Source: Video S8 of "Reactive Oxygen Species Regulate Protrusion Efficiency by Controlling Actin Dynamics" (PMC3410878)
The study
The authors add hydrogen peroxide (H2O2) to cultured PtK1 cells, an epithelial line from marsupial kidney, and examine cell migration, edge protrusion and the actin network.

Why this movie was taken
It is the combined-treatment condition in a set that also has control, H2O2-alone and blebbistatin-alone cells. Blebbistatin inhibits the ATPase of nonmuscle myosin II. The cell was injected with X-rhodamine-labelled actin, starved of serum for about 3 h, then treated with 50 µM blebbistatin plus 500 µM H2O2 for 30 min. Single greyscale panel, fluorescent speckle microscopy on a spinning disk confocal: bright speckles are labelled actin, used to follow F-actin movement and turnover. The medium for these experiments contained oxyrase to limit photobleaching. One frame every 10 s for 5 min (30 frames). No clock or scale bar is visible in the first and last frames; the scale is not known.

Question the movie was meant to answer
With myosin II inhibited and H2O2 present, how does F-actin move at the cell edge and farther inside the cell (measured at 5 µm from the edge)?

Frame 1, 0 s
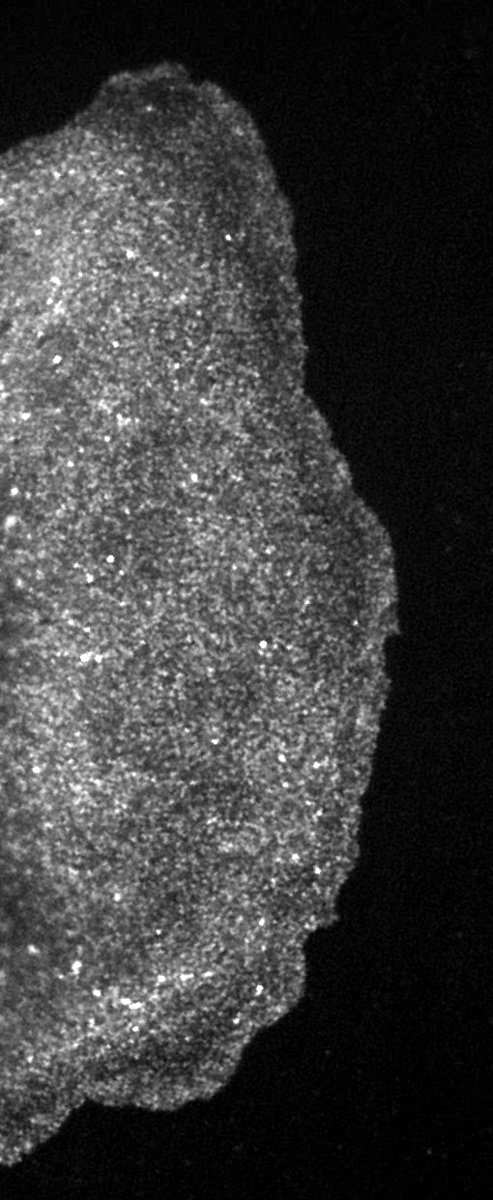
This is the spread margin of a PtK1 epithelial cell, where actin assembly and myosin II contraction normally share the work of moving the network. From other work, filaments assemble against the membrane in a narrow lamellipodium, largely through Arp2/3, flow rapidly rearward and mostly disassemble within a few micrometres, helped by cofilin. Behind it, the lamella holds longer-lived filaments that move inward more slowly and that myosin II pulls and gathers into bundles and arcs; in U2OS cells this lamellar flow needs a minimum of myosin activity (PMC3726642). Blebbistatin removes that pull, so inward flow that persists here must come mainly from assembly pushing against the membrane or from residual contractility. The experiment asks whether H2O2 changes flow at the edge and deeper in when myosin II cannot contribute.

After 30 min in both drugs, the cell remains well spread, with a continuous, finely scalloped margin, so it has not collapsed or rounded up. Its interior F-actin looks like a fine, nearly isotropic meshwork without thick stress fibres, with one loose band of brighter speckles near the lower lateral margin. The cell given blebbistatin alone looks similar, whereas the untreated cell and especially the H2O2-alone cell carry oblique bundles, so weak bundling fits myosin II inhibition, with one cell per condition. A faint actin-enriched rim with a dimmer zone behind it already marks a weak lamellipodium at the tip and along the central lobe. One frame cannot reveal flow or turnover.

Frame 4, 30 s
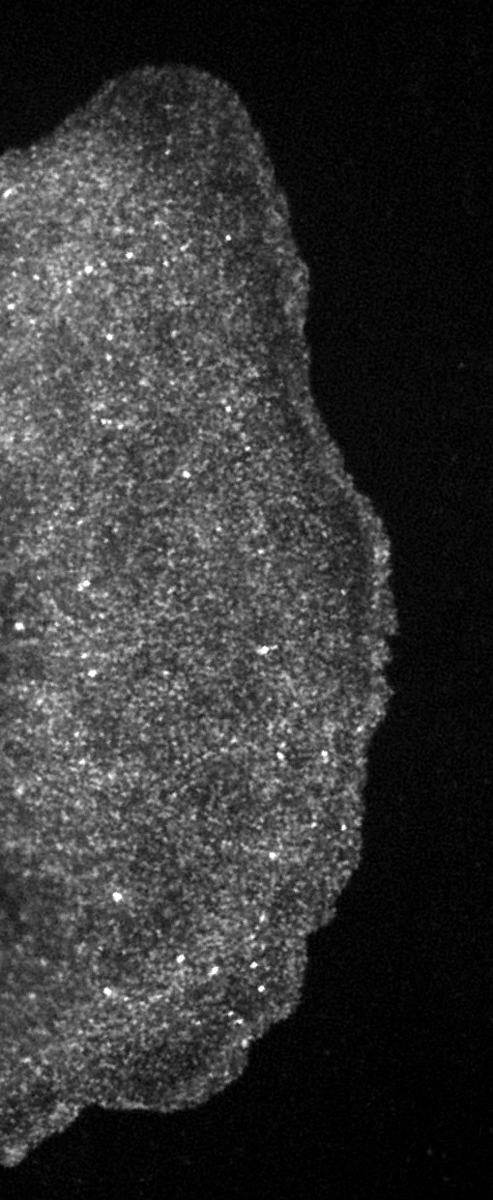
The cell is making actin at its edge and driving it rearward, while the deeper network hardly moves. Along the upper lateral margin and the central lobe, the faint F-actin rim sharpens by 20 to 30 s, with a clearer dim zone behind it. Speckles in the rim move away from the membrane fast enough to cross the rim in about a minute, and most of the upper flank moves slightly outward at the same time. Assembly must therefore be feeding both rearward flow and advance there. Since myosin II is inhibited, filaments growing against the membrane probably push the network back; in 3T3 fibroblasts, 50 µM blebbistatin likewise barely slows rearward transport at the lamellipodium (PMC5299216). The flow dies away across the dim zone, where disassembly probably thins the network.

Farther in, the fine meshwork keeps much of its speckle pattern from one frame to the next and drifts inward at less than a tenth of the rim speed, as expected if little contractile pull remains. Several of the brightest spots hold almost the same position for 30 s, while others appear or vanish between frames. The loose band near the lower margin dims mostly with overall photobleaching and stands out only slightly less.

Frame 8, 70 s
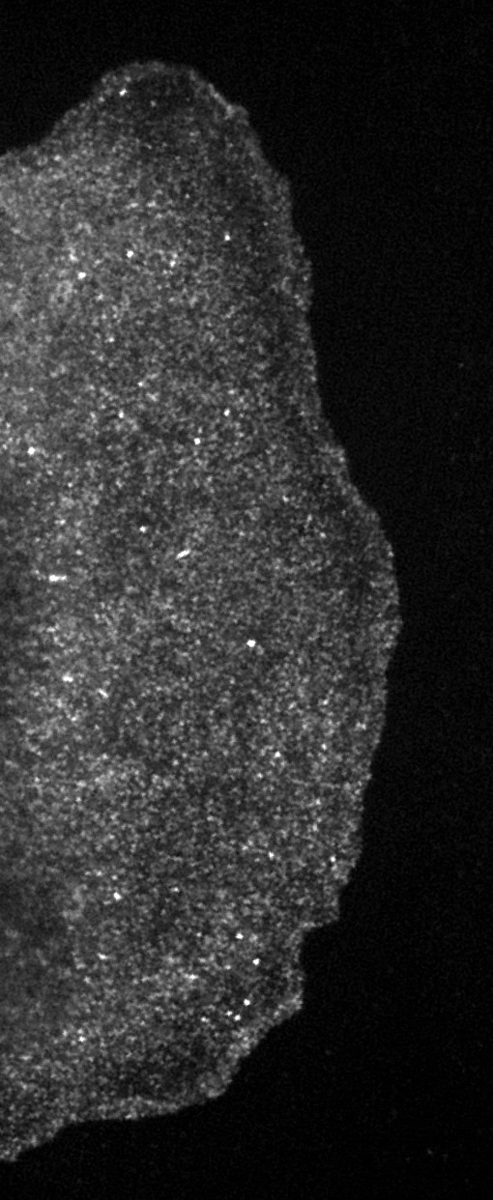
The cell keeps its edge dynamic with slight net advance, and the two speeds of its actin network persist. Rim speckles still run rearward at about the same speed, while the concave upper flank creeps outward and the central lobe recovers a small dip and moves out a little, its margin smoother as small points are absorbed. At the lobe, the contrast between the actin-rich rim and the dimmer zone softens by 60 to 70 s without disappearing, and its rearward flow slows slightly; probably the rim is merging with the network behind it as assembly and disassembly shift. Lower down, the notch in the margin becomes more pronounced from 50 s as the edge just below it pushes out slightly, so protrusion remains local. At the bottom, a shallow indentation fills.

Deeper in, the meshwork drifts inward collectively but only at about a tenth of the rim speed. The brightest spots behave differently: several stay nearly fixed, while others shift, and one can be followed, tentatively, toward the edge in uneven steps. One central spot moves inward faster than the meshwork around it. These probably include actin aggregates or actin on vesicles, so they are poor flow markers compared with the fine speckles.

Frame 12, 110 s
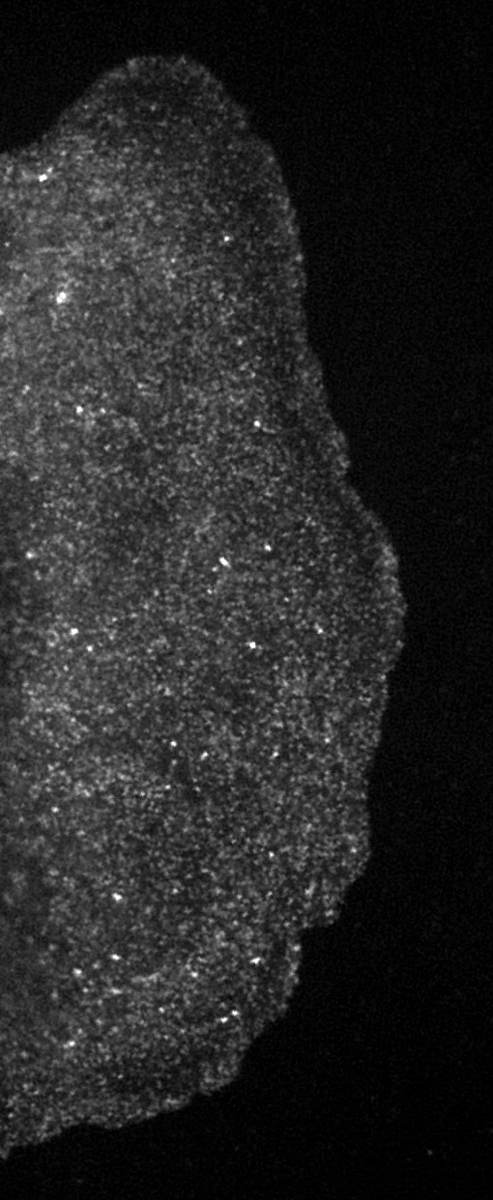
The cell keeps remodelling its edge patchily, with no inward collapse. The central lobe moves outward about as much as the concave flank above it, where a small bump forms, and a compact bright F-actin patch appears on the lobe's rim from about 80 to 90 s. The lobe's rearward flow slows clearly in this interval, so its slow advance probably does not reflect faster assembly; less of the new polymer is being lost to rearward slip. The margin just above the lower notch advances while the edge below it draws back. Along the upper flank the thin F-actin rim and the dimmer zone behind it persist, so assembly there probably still balances disassembly close to the membrane.

Deeper in, the meshwork continues its slow inward drift, roughly a tenth of the rim speed. One spot beneath the flank keeps to nearly this pace, so it may ride on the network. Others wander: two beneath the flank barely move at first, then step toward the edge, and an elongated spot turns between frames and may reverse, if it is one object. The mobile spots do not report network flow; they are probably vesicle-associated actin or loose aggregates, and a comet tail is possible but unproven. The meshwork forms no new arcs or thick bundles, consistent with weak contractility.

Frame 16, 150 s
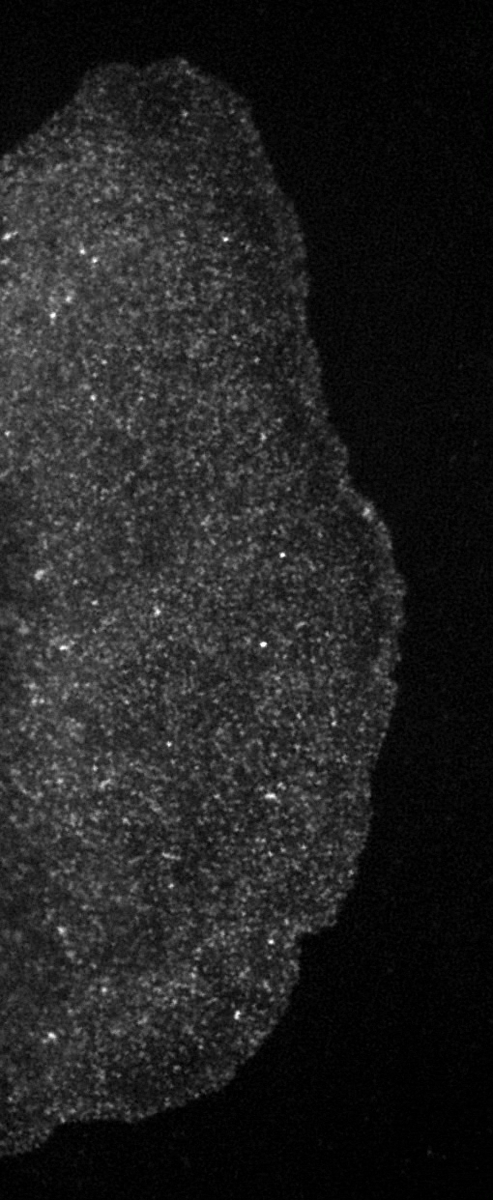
The cell holds its spread shape while actin movement at the central lobe quiets down. From 120 s the bright margin there separates more clearly from a dimmer band behind it, sharpest at 140 to 150 s, but the lobe advances only slightly and its rearward flow falls to its slowest so far. Less flow and little advance together mean that assembly at the membrane has probably dipped here, so the brighter rim may reflect actin that lingers longer near the edge; a new burst of filaments beginning at the lobe's shoulder by 150 s is another possibility. Elsewhere, rim speckles still stream rearward and the margin below the lobe moves outward. The upper tip flattens and becomes slightly indented, and the margin below the lower notch fills out and smooths.

Deeper in, the meshwork drifts inward slowly as before. The elongated bright spot, if it is one object, runs rapidly inward between 120 and 140 s, then stops and blurs. A spot nearby steps outward and then holds, and the central one steps back toward the edge by 150 s. Such uncoordinated motion suits vesicle-associated actin, perhaps motor-driven, not network contraction. The loose band near the lower margin is still recognisable, allowing for the bleaching of the whole cell, and no arcs join it.

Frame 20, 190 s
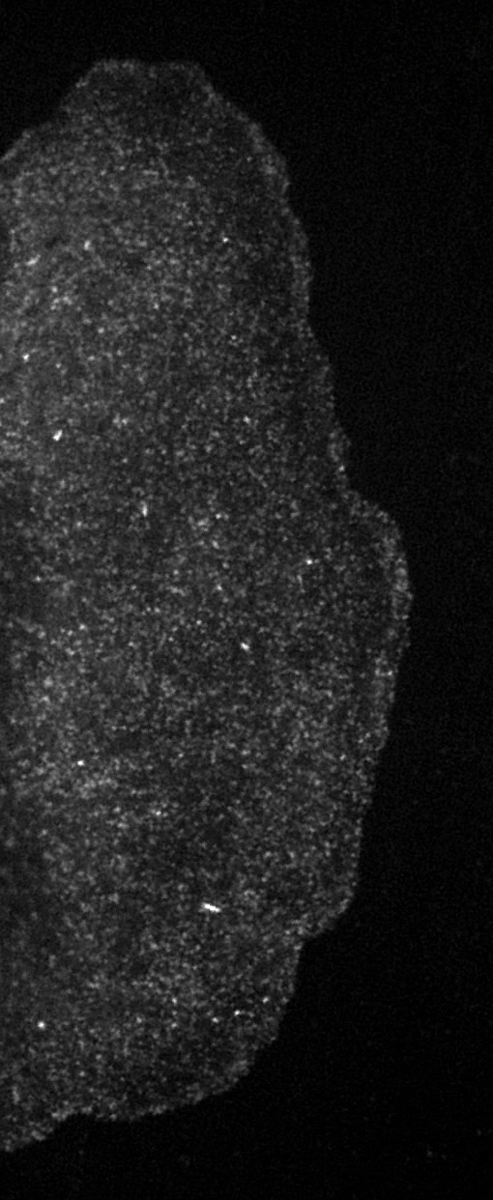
The cell starts a burst of actin assembly at the central lobe and converts part of it into outward growth. F-actin is thickest along the lobe's upper shoulder at 150 to 160 s, then this shoulder swells outward through 170 to 190 s and keeps a rim with a dimmer zone behind it. Rearward flow in the lobe's rim more than doubles at the same time. Edge advance and rearward flow rising together argue for roughly two to three times more assembly, rather than tighter adhesion holding the network still, since better grip would slow the flow. This happens with myosin II inhibited. The upper tip fills its earlier indentation, and the upper flank edges out unevenly.

Deeper in, the meshwork does not follow the burst: its inward drift stays at about a tenth of the rim speed, so the extra flow is absorbed within the rim and dim zone. A central bright spot moves inward after 160 s, then partly returns at 190 s, while a neighbour works outward and another beneath the upper flank stays nearly fixed. A bright elongated spot appears abruptly at 180 s and, if the same object, moves edgeward by 190 s; it may have entered focus. These opposing paths again argue against coherent contraction. The loose band near the lower margin has mostly blended into the meshwork by 190 s, and no arcs form.

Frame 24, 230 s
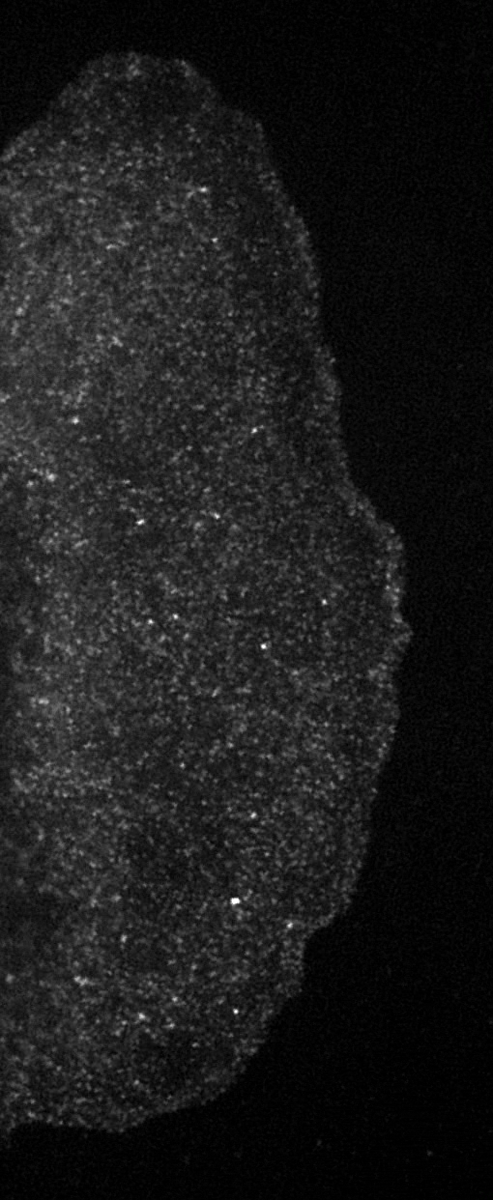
The cell's central lobe switches from protrusion to stalling and partial retraction. Its shoulder holds its swelling at 200 s, then F-actin thickens into irregular bright patches along the rim at 210 to 220 s as the shoulder loses its overhang, leaving a small point below it. Rearward flow in the lobe's rim reaches its fastest yet while the edge gives ground, so the network is now slipping back faster than assembly replaces it. Probably it is weakly anchored and is compacting or folding into a ruffle under membrane tension; residual myosin II cannot be excluded. Meanwhile the upper flank advances, with its thin rim and dimmer zone clearer by 230 s, the tip rounds, and the margin above the lower notch moves out. At the bottom margin, a projection draws back strongly while the shallow indentation beside it fills. The cell therefore redistributes protrusion rather than withdrawing overall.

Deeper in, the meshwork keeps its slow inward drift, so the lobe's retraction is not part of a whole-network contraction. The elongated spot pivots and pauses, then moves edgeward after 210 s and looks compact by 230 s, perhaps by turning in depth. The central spot works outward and then holds, and the one beneath the upper flank, long nearly still, shifts inward by a few speckle widths. No arcs form.

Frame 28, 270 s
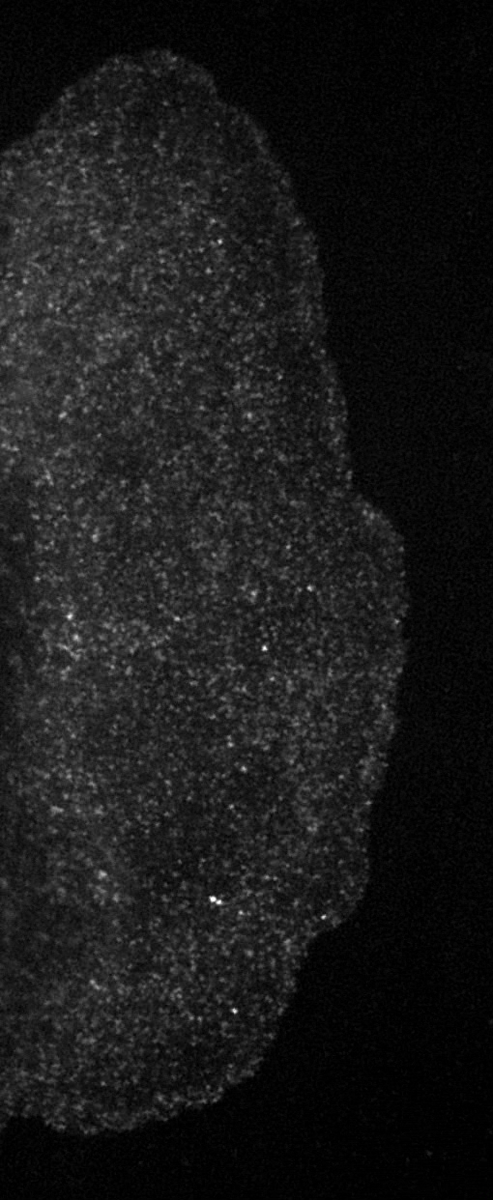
The cell spreads its edge growth out again: the central lobe smooths while neighbouring margins advance. The lobe's bright F-actin patches fade through 250 to 270 s and its small point is absorbed, yet the edge holds its position or edges out. Rearward flow there eases from its peak, so the compacted rim actin has probably disassembled or blended into the network behind, rather than leading to a deeper retraction. Below the lobe, a thin rim with a dimmer zone behind it is clearer at 240 to 260 s as that margin edges outward, and the upper flank also creeps forward with rapid rearward flow in its rim. Assembly thus still drives patchy protrusion.

Deeper in, the meshwork keeps drifting inward at about a tenth of the rim speed. The bright elongated spot reverses, moving inward until 250 s, then stops and resolves into two adjacent spots; two neighbouring objects now explain its changing shape better than turning in depth. Another spot, if the same one, runs inward from 240 to 260 s and halts. One near the lobe moves inward roughly ten times faster than the surrounding meshwork, so it is not simply carried by network flow, while the central spot stays fixed. No arcs form.

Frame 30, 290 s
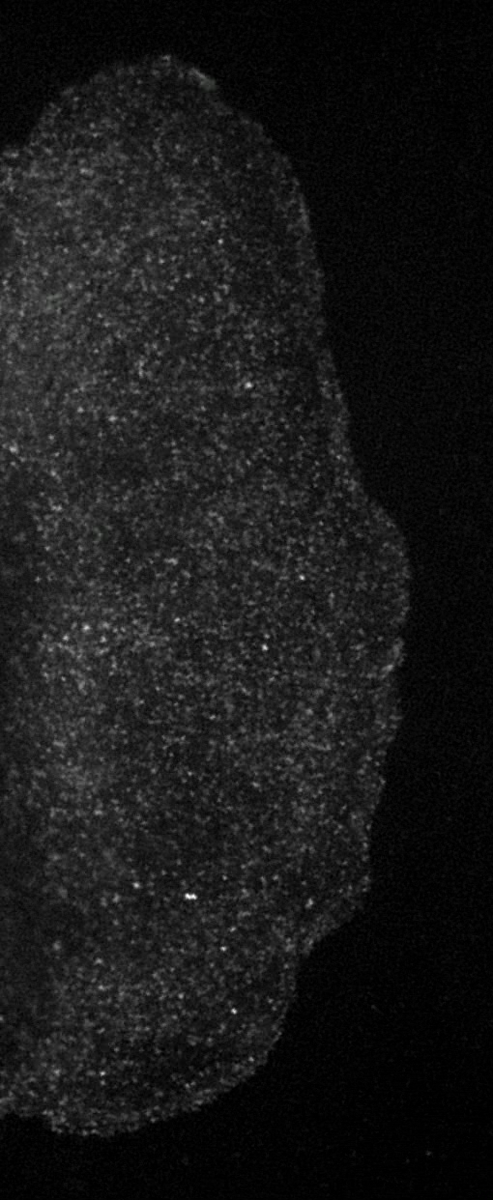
The cell keeps turning over its edge patchily to the end, growing at some stretches while others give way. The central lobe's upper half edges outward and the step above it smooths; rearward flow in the lobe's rim has slowed, which may let more of its new actin become advance, though this last interval is short. Just below, F-actin brightens in a small rim patch at 280 to 290 s as the margin indents slightly, resembling the compaction seen after 200 s. The tip draws back a little while its rim brightens on one side, and the lower margin fills out. The upper flank keeps its rim, dimmer zone and rapid rearward flow, so edge assembly and nearby disassembly probably continue with myosin II inhibited.

Deeper in, the meshwork still creeps inward at roughly a tenth of the rim speed, neither stopping nor speeding up. The paired bright spots separate as one runs inward by 280 s, and the other appears to catch up by 290 s. This supports two objects, probably motor-driven cargo carrying actin. The spot near the lobe steps outward, then inward, again unlike the network. Other spots stay nearly fixed and no arcs form.

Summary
The cell margin is shaped by filament assembly against the membrane, disassembly behind it, adhesion to the substrate and, normally, myosin II pull. With blebbistatin and H2O2 present, the cell stayed spread and kept remodelling its edge for 5 min, gaining about 6% in visible area. A thin F-actin rim, faint at 0 s and sharper by 20-30 s, streamed rearward throughout. Behind it lay a dimmer zone where the flow died away, probably with local disassembly, and then a fine meshwork that crept inward at about a tenth of the rim speed. At the central lobe, flow slowed until 110-150 s. An assembly burst then drove flow and edge outgrowth up together (150-190 s), the shoulder partly gave way as flow peaked and bright actin patches formed (210-220 s), and the edge smoothed by 270 s. The upper flank gained the most, by more than a rim width. At the bottom margin an indentation filled while a neighbouring projection drew back. No arcs or thick bundles formed. The loose speckled band seen at 0 s was still recognisable at 150 s and had mostly blended in by 190 s, beyond the bleaching that dimmed the whole cell. Bright spots either held nearly still or moved in uncoordinated directions.

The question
At the edge, F-actin flows rearward fast, crossing the rim in about 1 to 1.5 min, although myosin II is inhibited. Adding flow and net advance, roughly four fifths of the new network goes rearward and one fifth into protrusion, so assembly probably drives both. Farther inside, flow is slow but real: about 0.1 of the rim speed, directed inward from all sides, and steady from about 30 s to the end. Without a scale I cannot place 5 µm exactly, but flow is slow everywhere from two to about ten rim widths in, so 5 µm probably lies in this slow zone.

The companion cells sharpen this. In the untreated and H2O2-alone cells, fast flow continues deep behind the edge with little drop over the same distance. In the blebbistatin-alone cell the interior is as slow as here, or slightly slower, but the rim also flows at only about a third of this cell's speed. This suggests that deep fast flow needs myosin II and that H2O2 cannot restore it, while H2O2 can speed edge flow without myosin II. It rests on one cell per condition, similar but unverified magnification, and a narrow rim in the blebbistatin cell that is hard to measure.

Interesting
1. Rim brightening has different outcomes. At the lobe it preceded swelling with faster flow (150-190 s), but accompanied retraction with still faster flow (210-220 s). The first fits an assembly burst, the second slip and compaction of a weakly anchored network. Confidence is moderate. Image labelled Arp2/3, actin and paxillin with a membrane marker, using faster frames.

2. Bright actin spots behave as at least two populations. One beneath the upper flank crept inward at about the meshwork's pace for 200 s, while others run, pause and reverse far faster than the network. Slow ones may be held by, or part of, the meshwork; mobile ones may be vesicle cargo. I am confident they differ in motion, not in identity. Co-image paxillin and vesicle markers, and depolymerise microtubules with nocodazole.

3. The notch in the lower lateral margin persists near one place while adjacent edge advances, softening only late. A local adhesion or membrane tether may restrain it. Confidence is low. Combine interference reflection or paxillin imaging with local adhesion ablation.

